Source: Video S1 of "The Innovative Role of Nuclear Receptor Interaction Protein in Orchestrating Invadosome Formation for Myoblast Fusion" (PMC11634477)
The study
The authors work with C2C12 mouse myoblasts, which can differentiate and fuse into multinucleated myotubes. They test whether the protein NRIP has a part in fusion and in the actin-rich structures linked to it.

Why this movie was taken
To follow NRIP and actin together in living cells. C2C12 myoblasts were co-transfected with EGFP-NRIP (green, NRIP) and mCherry-actin (red, actin); overlap looks yellow in merged views. Cells were replated on Matrigel-coated cover glass in differentiation medium and filmed at 37°C on a laser TIRF/spinning disc confocal microscope. The methods give one image every 10 min for 6 h. No clock or scale bar is visible in the two frames seen. The first frame is green only on black; the last is a colour merge over a grey transmitted-light image. The file may therefore show channels or views one after another, so frame number may not equal elapsed time; this is unsure.

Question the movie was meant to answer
Where are NRIP and actin in differentiating myoblasts, and do their distribution and the cells' shape and contacts change over time?

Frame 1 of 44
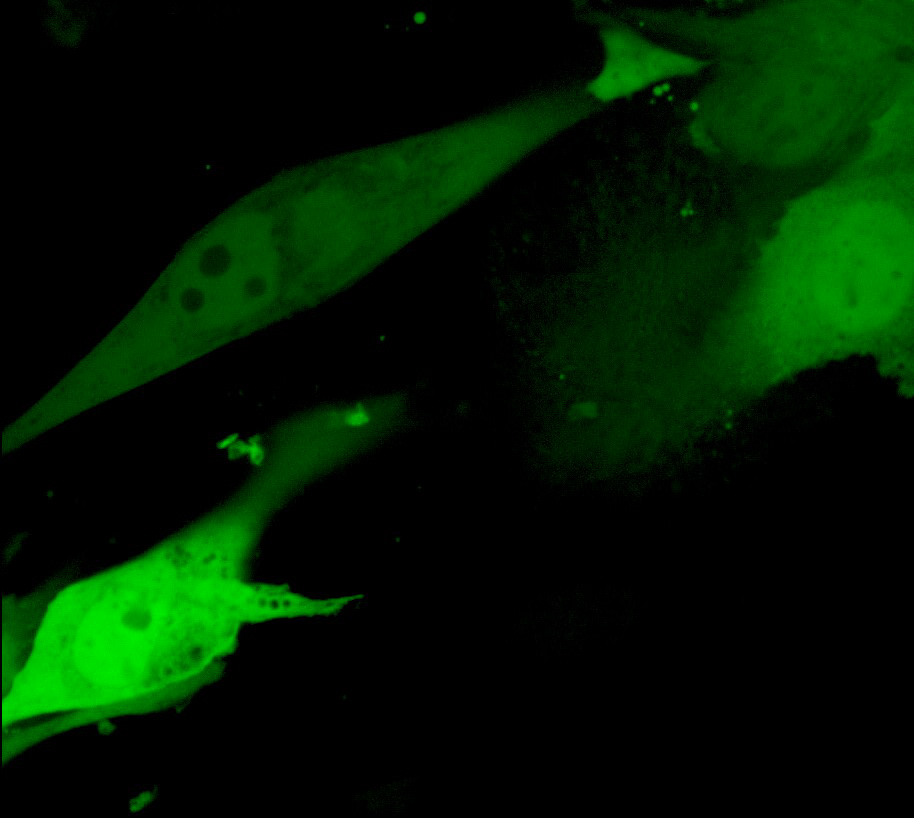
C2C12 myoblasts build muscle fibres by leaving the cell cycle, elongating, adhering to one another and merging into multinucleated myotubes. In other work, branched actin drives invasive protrusions into the partner cell at the fusion site, a step that fusion needs alongside the fusogens Myomaker and Myomerger (PMC12854672). NRIP, a WD40-repeat protein known as a nuclear receptor cofactor, also binds calcium-calmodulin and the actin crosslinker alpha-actinin-2 (PMC11267858), so it could work in the nucleus, at the actin cytoskeleton, or both; tagging it alongside actin tests whether the two meet where cells touch.

Here EGFP-NRIP fills both cytoplasm and nucleus, about 1.1 times brighter in the brightest cell's nucleus, sparing the round nucleolar areas and small cytoplasmic vacuoles, and it shows no obvious concentration at most cell edges. Expression differs widely between cells, as expected after transient transfection, so brightness cannot be read as differentiation stage. The long spindle-shaped cell has the bipolar form of a differentiating myoblast and one clear nucleus with three nucleoli; a second rounded area beside it lacks nucleoli, so it is more likely thick, organelle-rich cytoplasm than a second nucleus. Its tapered end approaches a small, brighter cell or cell process next to the spread cells, a possible contact. The brightest cell extends a pointed, NRIP-filled protrusion where no labelled cell is visible, though untransfected neighbours would not show here. Actin is not shown here, so neither its enrichment nor fusion can be judged yet.

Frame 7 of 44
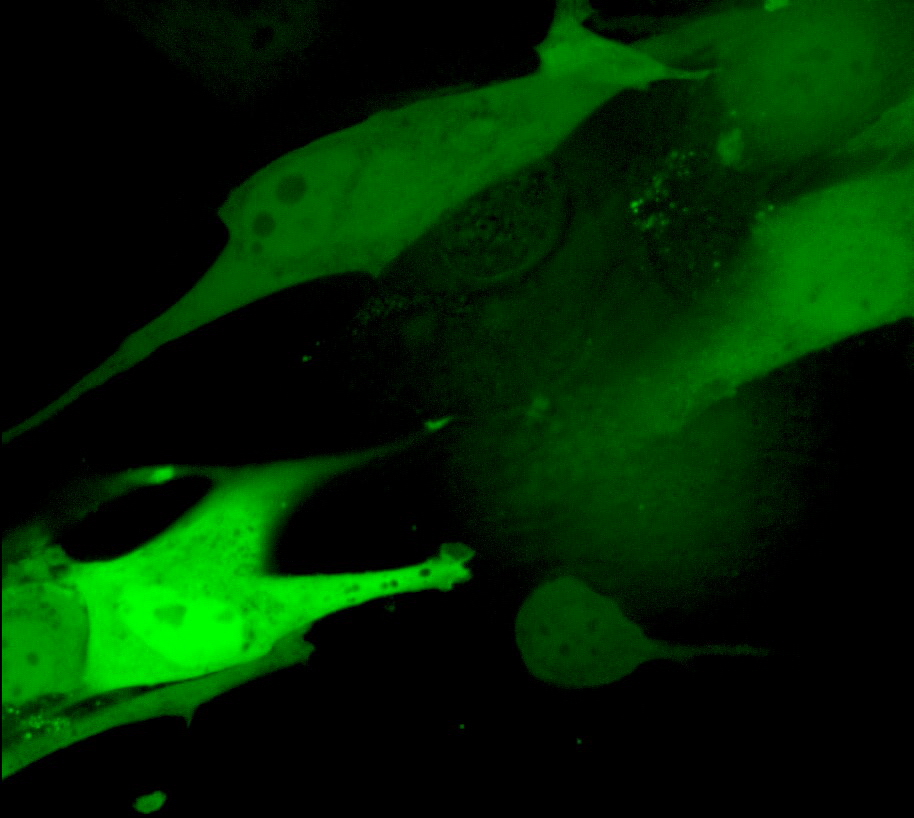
The myoblasts are migrating and reshaping into closer contact, but fusion is not shown. All seven frames are NRIP and change smoothly, so this is a true time series, about an hour at the stated interval. The brightest cell pushes its main protrusion forward, fastest between frames 5 and 6, to a blunt, ruffled tip, and its nucleus turns and shifts toward it. In other migrating cells, actin polymerisation drives the front while actomyosin pulls the nucleus along. Its second arm thins and reaches toward the spread cells. Behind it, a dimmer cell arrives and presses close, yet the step in EGFP-NRIP level stays sharp, so their cytoplasms have probably not mixed. A small, rounded NRIP-labelled cell comes into the focal plane and shows a thin tail.

The spindle cell shortens and broadens, moving its nucleus forward and leaving a thin tail; its NRIP signal rises by about a third, as a thickening or better-focused cell would show. Its front closes the dark gap to the bright piece ahead and now meets or overlaps it. That piece keeps the brighter signal and puts out its own thin processes, so it is probably a separate cell or process, though a narrow connection cannot be excluded. NRIP fills the advancing protrusions but is dimmer at the ruffled tip than in the shaft behind it.

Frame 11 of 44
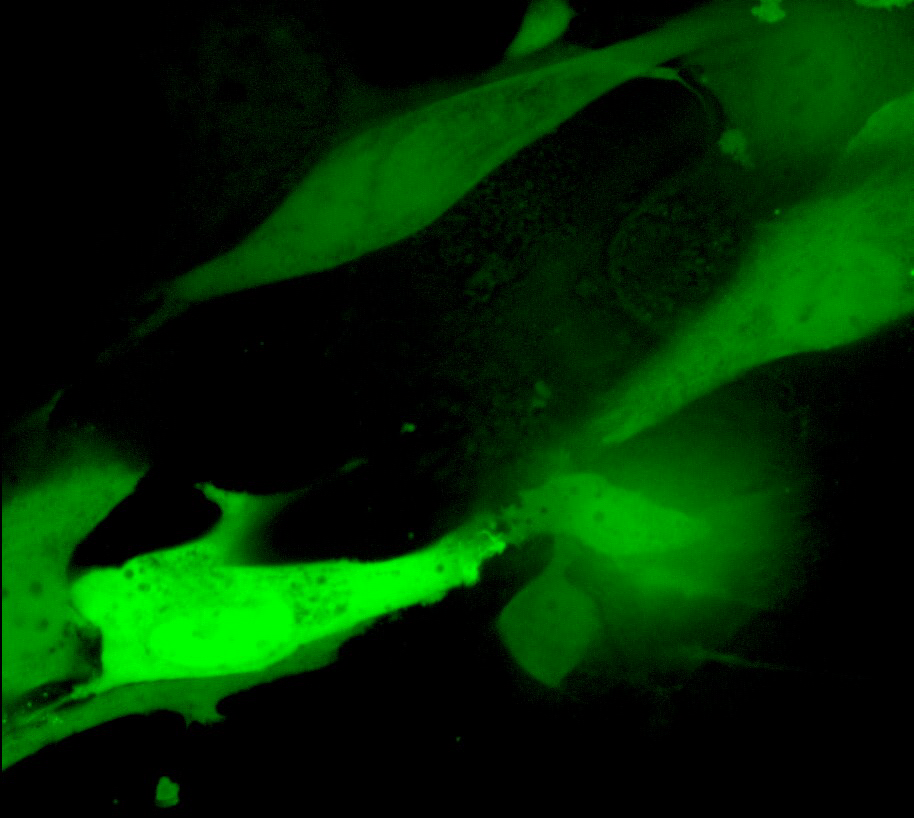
The myoblasts are letting go of old attachments and making new contacts, over about 40 minutes at the stated interval. The brightest cell's side arm breaks two links between frames 8 and 9: the strand toward the dimmer neighbour recoils into a knob and is drawn in, and the long thin extension toward the spread cells also largely disappears. Both are expected when actomyosin tension outlasts adhesion. Its main protrusion thickens, its nucleus follows, and by frame 11 its ruffled tip meets or overlaps a cell that was a rounded, out-of-focus glow and is now spreading or coming into focus. The small round cell drops its tail and extends a neck toward the same newcomer, so three cells converge. EGFP-NRIP still falls about twofold at the bright tip, giving no evidence of cytoplasmic mixing. NRIP does outline small knobs and a curled rim at this tip in frames 10 and 11, but the rim is no brighter than the shaft, so folded or thicker membrane is more likely than selective recruitment.

A dimmer neighbour begins to peel from the brightest cell's rear. The spindle cell's tail thins and its front narrows and extends, while most of the brighter piece there now separates from it, as a neighbouring cell's process would.

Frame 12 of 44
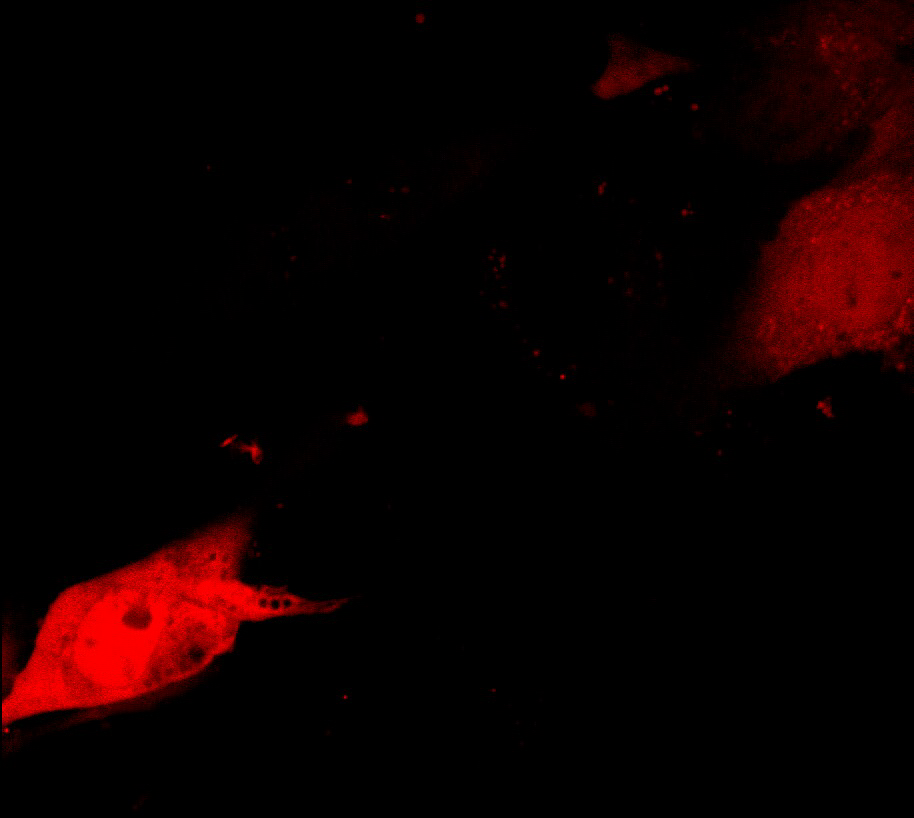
The movie now switches from EGFP-NRIP to mCherry-actin and probably returns to the start, because the brightest cell again has the pointed protrusion of frame 1; its altered shape is therefore not a sudden retraction. In this cell, actin fills cytoplasm and nucleus and spares the nucleolus and vacuoles, much as NRIP does. That even signal probably reflects abundant unpolymerised actin, which can enter nuclei, and could hide fine filaments. The narrow protrusion shows faint lengthwise streaks, perhaps bundled filaments, and one ruffled margin is slightly brighter, but no focus marks a fusion site.

The spindle cell has almost no mCherry-actin despite clear NRIP, so co-expression varies and NRIP bleed-through seems small. The piece near its front does carry mCherry-actin, supporting a separate cell or process rather than cytoplasm shared with the spindle cell. The spread cells hold scattered puncta, either actin patches or vesicles containing tagged protein.

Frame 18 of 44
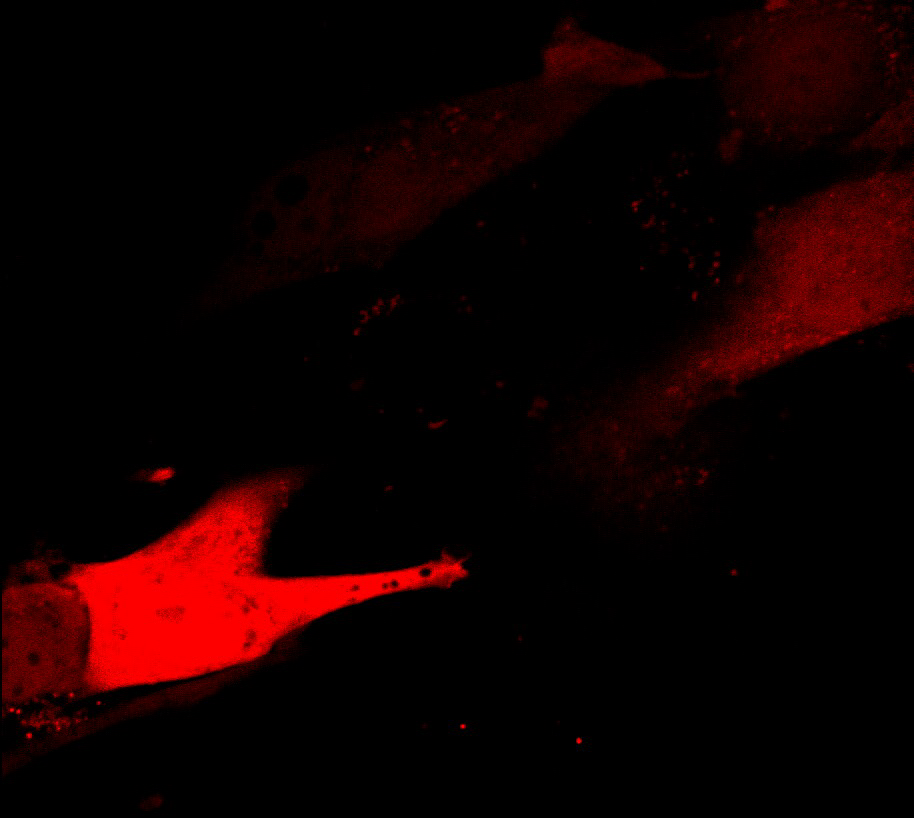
The myoblasts repeat the migration seen in the NRIP series, now with mCherry-actin, so this is about an hour if it is the same period. The brightest cell withdraws its narrow rear while its main protrusion dips slightly and then lengthens, fastest after frame 15. Its pointed tip becomes a ruffled, spiky end, probably where Arp2/3-branched and bundled filaments push the membrane. Even so, actin shows no strong focus there: the tip stays mostly below saturation and by frame 18 is dimmer than the shaft behind it, just as NRIP was. Thick, bright cytoplasm in the cell body could still hide filaments. The dimmer neighbour flattens against its rear along a smooth border, and actin still steps sharply across it. With NRIP showing the same step, close adhesion is more likely than fusion.

The spindle cell, nearly dark at first, gains diffuse mCherry-actin throughout its body. Its NRIP rose by about a third over the matching frames as it shortened and broadened, so thickening or settling into focus probably contributes, with continuing expression also possible; the display may exaggerate the gain because weak actin starts below its visible range. Transfer from the brighter piece at its front is possible, but the lasting brightness step argues against an open connection. That piece grows a thin process toward the spread cells, further supporting a separate cell.

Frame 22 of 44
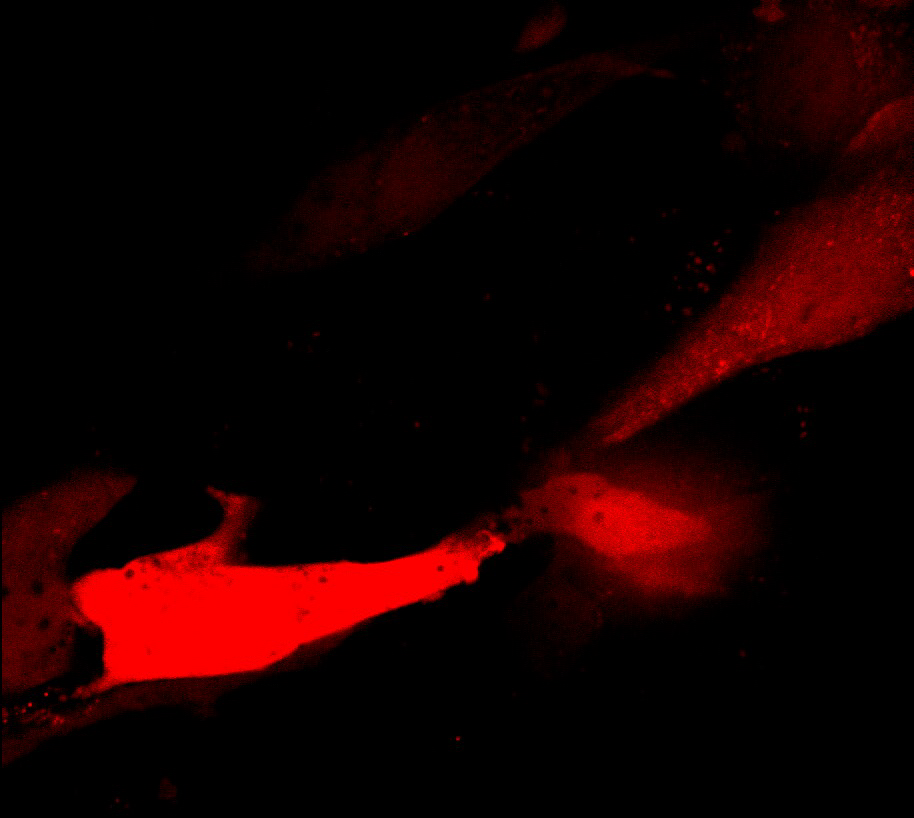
The myoblasts trade an old contact for a new one, repeating the end of the NRIP series and confirming that both series cover the same period. The brightest cell draws in its broad side arm, which loses about half its actin-rich area from frame 18 to 19 and half again by frame 20; the recoiled knob then appears joined to it as a thin, hooked stub in frames 21 and 22. The dimmer neighbour peels from part of its rear and opens a gap. A parted border argues against fusion there.

Its main protrusion thickens while the newcomer settles onto the matrix or into focus. In frame 22 the newcomer's thin, vacuole-dotted lobe meets or overlaps the tip. Actin outlines small knobs and a curled rim at this tip, and NRIP outlined the same structures in the matching frames. The rim began forming before contact and carries both proteins, so it is probably a migratory ruffle or folded, thicker membrane; an early invasive structure is possible but needs a membrane marker to tell. The sharp step in actin beyond the rim gives no sign of cytoplasmic mixing.

Most of the brighter piece moves away from the spindle cell, whose actin and NRIP signals both fall after peaking near frame 20 and its NRIP counterpart. The earlier actin gain was therefore probably focus or cell thickness rather than transfer.

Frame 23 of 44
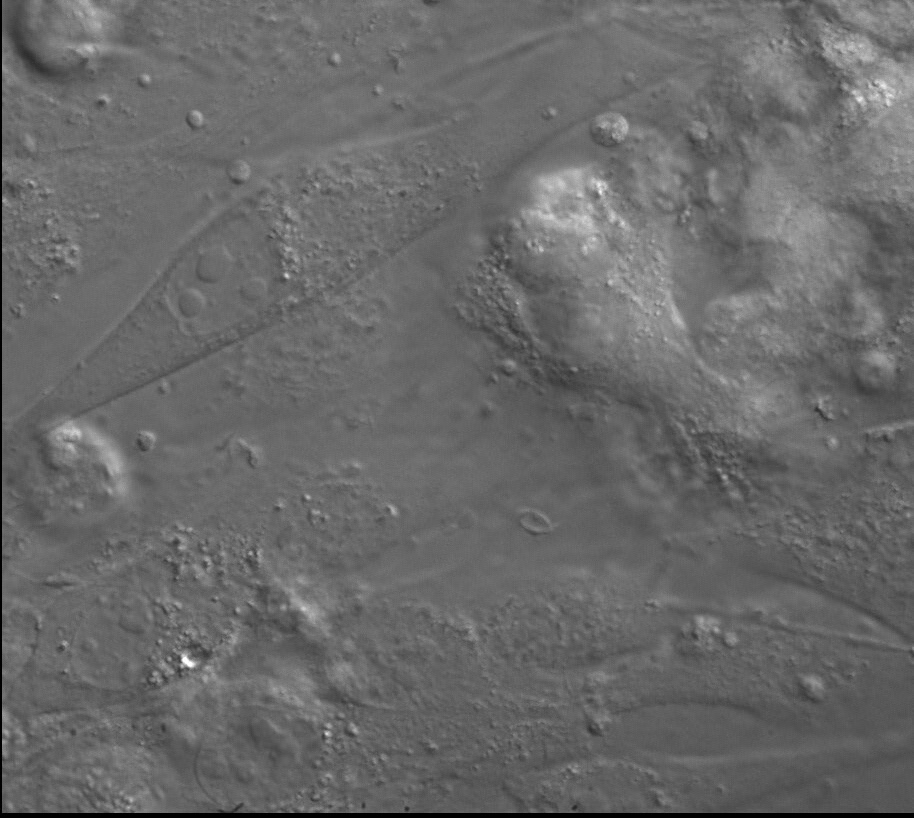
The labelled myoblasts turn out to be a minority in a crowded culture, so many of their possible fusion partners were invisible in the fluorescence series. The movie now switches to unlabelled transmitted light, probably back at the start, so this is not a sudden change in the cells. Flat, elongated myoblasts overlap across most of the field, and others pile into a thick mound. The brightest cell's protrusion, which showed no labelled cell around it at first, therefore advances over or between unlabelled neighbours.

The long, straight-edged cell that matches the spindle cell shows one clear oval nucleus with several round nucleoli, and granular organelles packed beside it. Those organelles lie where NRIP showed a second rounded area, which supports a single nucleus. A few rounded cells sit above the layer; they could be dividing, dying or poorly attached. The mound's height fits some labelled cells appearing only as blurred glows. Membrane borders are too faint here to judge fusion.

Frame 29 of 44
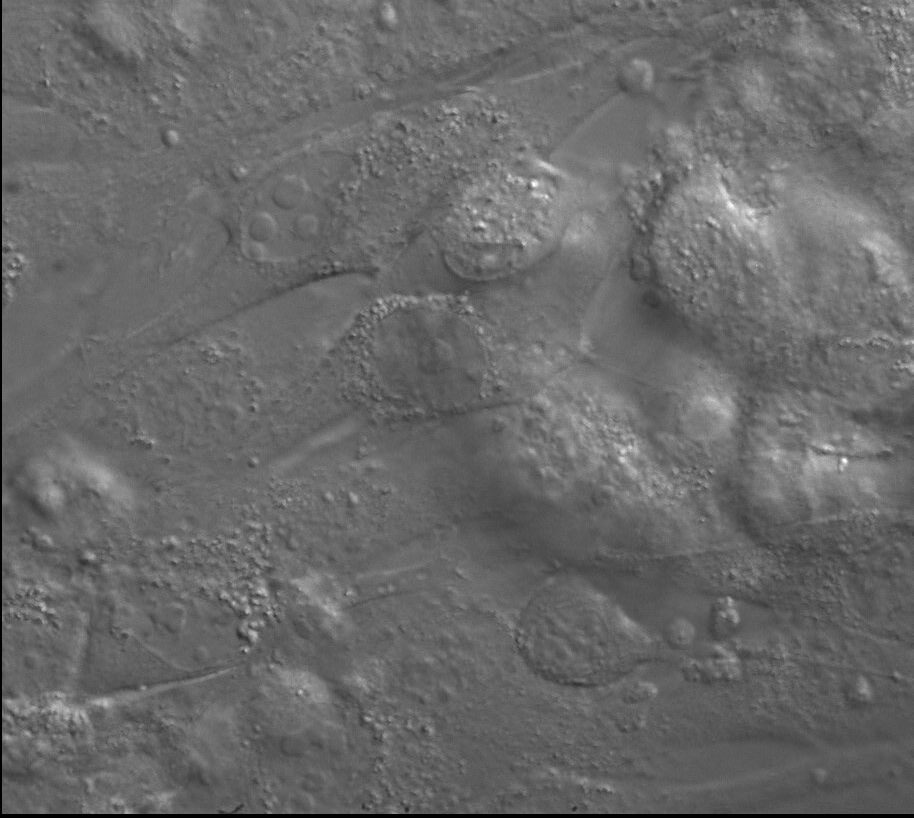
The piled-up myoblasts are loosening and crawling over one another, changing partners without a clear fusion. The mound of frame 23 resolves into separate cells over about an hour at the stated interval. Its front cell flattens until one oval nucleus, ringed by granular organelles, comes clearly into view. The cell above it rounds up through frames 26 to 28, then settles by frame 29 as a flatter oval that meets or overlaps the spindle cell's front.

Behind them, a gap persists as a smooth concave edge and by frame 29 is bordered by a straighter margin. Such edges usually form where actomyosin tension pulls between adhesions, so the cells are probably still tethered. The blebby cell across the gap bulges upward.

The spindle cell's nucleus advances with its organelles ahead of it, still single with its three prominent nucleoli, matching the fluorescence series. Cell outlines remain traceable at several contacts, favouring adhesion or overlap over fusion, though cell stacking could hide a small opening.

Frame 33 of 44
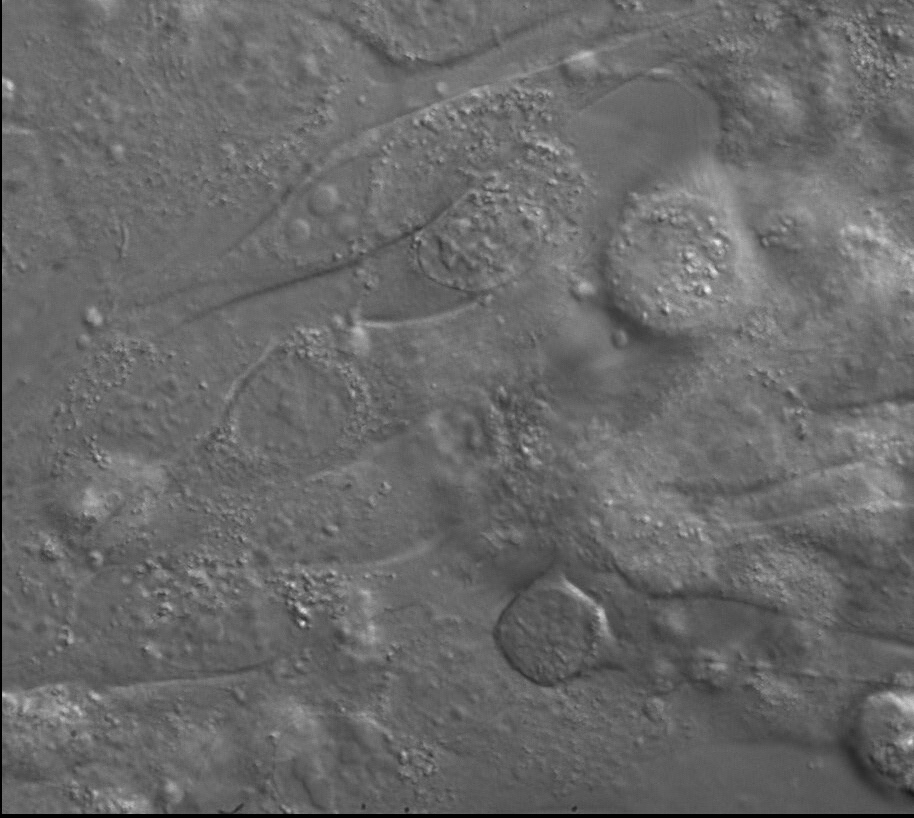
The myoblasts keep sliding past one another and changing height, which builds contacts without visible fusion. The spindle cell's nucleus, still single with its round nucleoli, advances while the neighbouring cell's large oval nucleus moves the opposite way, so the two shear past each other. The oval cell at the spindle cell's front spreads and sinks into the layer. Its granules now abut the spindle cell's organelles, but a margin still crosses beside its nucleus, favouring overlap over merging.

The blebby cell across the gap smooths into a teardrop, is drawn into a taut-edged neck by frame 32, then rounds, with an arc-edged clear area behind it. Cortical contraction with partial detachment would explain this; preparation for division is possible. Below it, a broad cell front spreads and the mound cell flattens. The small round cell points a new neck toward them, matching the convergence seen in fluorescence.

A heavily blebbing cell appears at the edge in frame 30 and then smooths, so its blebs were probably reversible, actomyosin-driven bulges rather than cell death.

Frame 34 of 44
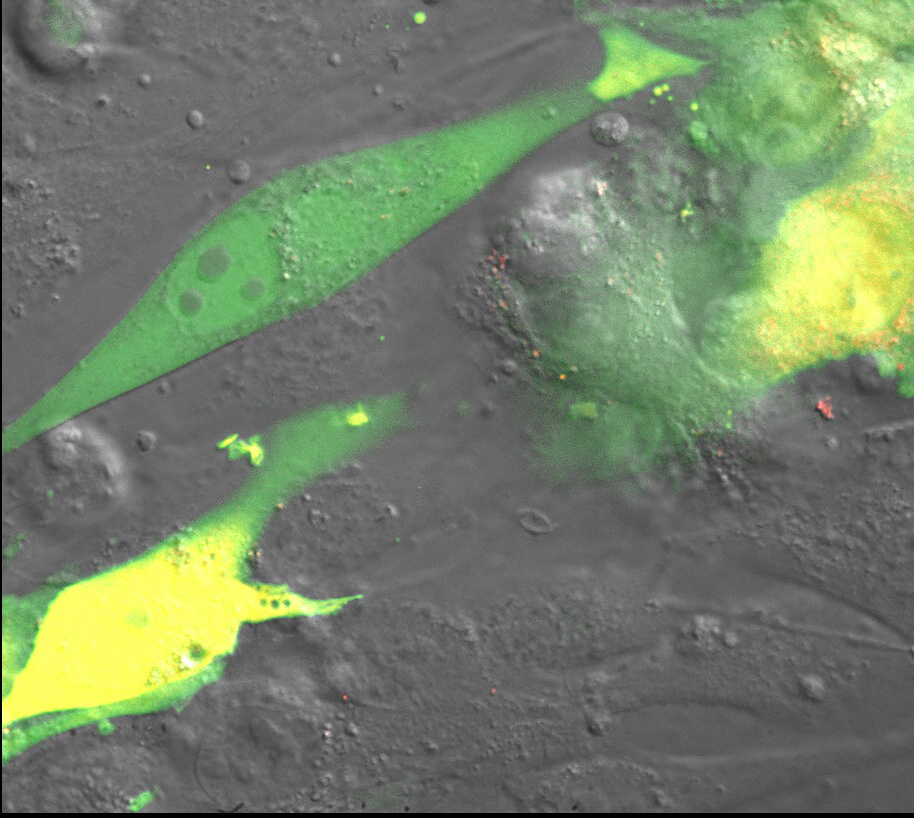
The merged view, probably back at the start of the period, shows that NRIP and actin share the same cells without sharing a distinct fusion site. In the brightest cell both fill the cell body, including the nucleus, but the merge is scaled close to saturation, so this overlap shows co-occupancy, not binding. Its thin margins and blurred side arm look NRIP-dominated, probably because they hold too little mCherry-actin to show at this scaling; the lower fringe could also be a neighbour's edge. Its narrow protrusion carries both proteins and three excluded vacuoles as it reaches over or between unlabelled myoblasts.

The spindle cell holds NRIP but almost no mCherry-actin, around one nucleus with three nucleoli. The piece at its front carries both and ends in a sharp, concave edge, as a separate tethered cell or process would.

Some puncta near the spread cells' granules carry mCherry with little or no EGFP. Vesicles that hold mCherry-actin but no NRIP would look like this, and so would acidic lysosomes, where EGFP dims, though not always completely (PMC4207750), while mCherry persists. Degradative vesicles are therefore more likely than actin patches.

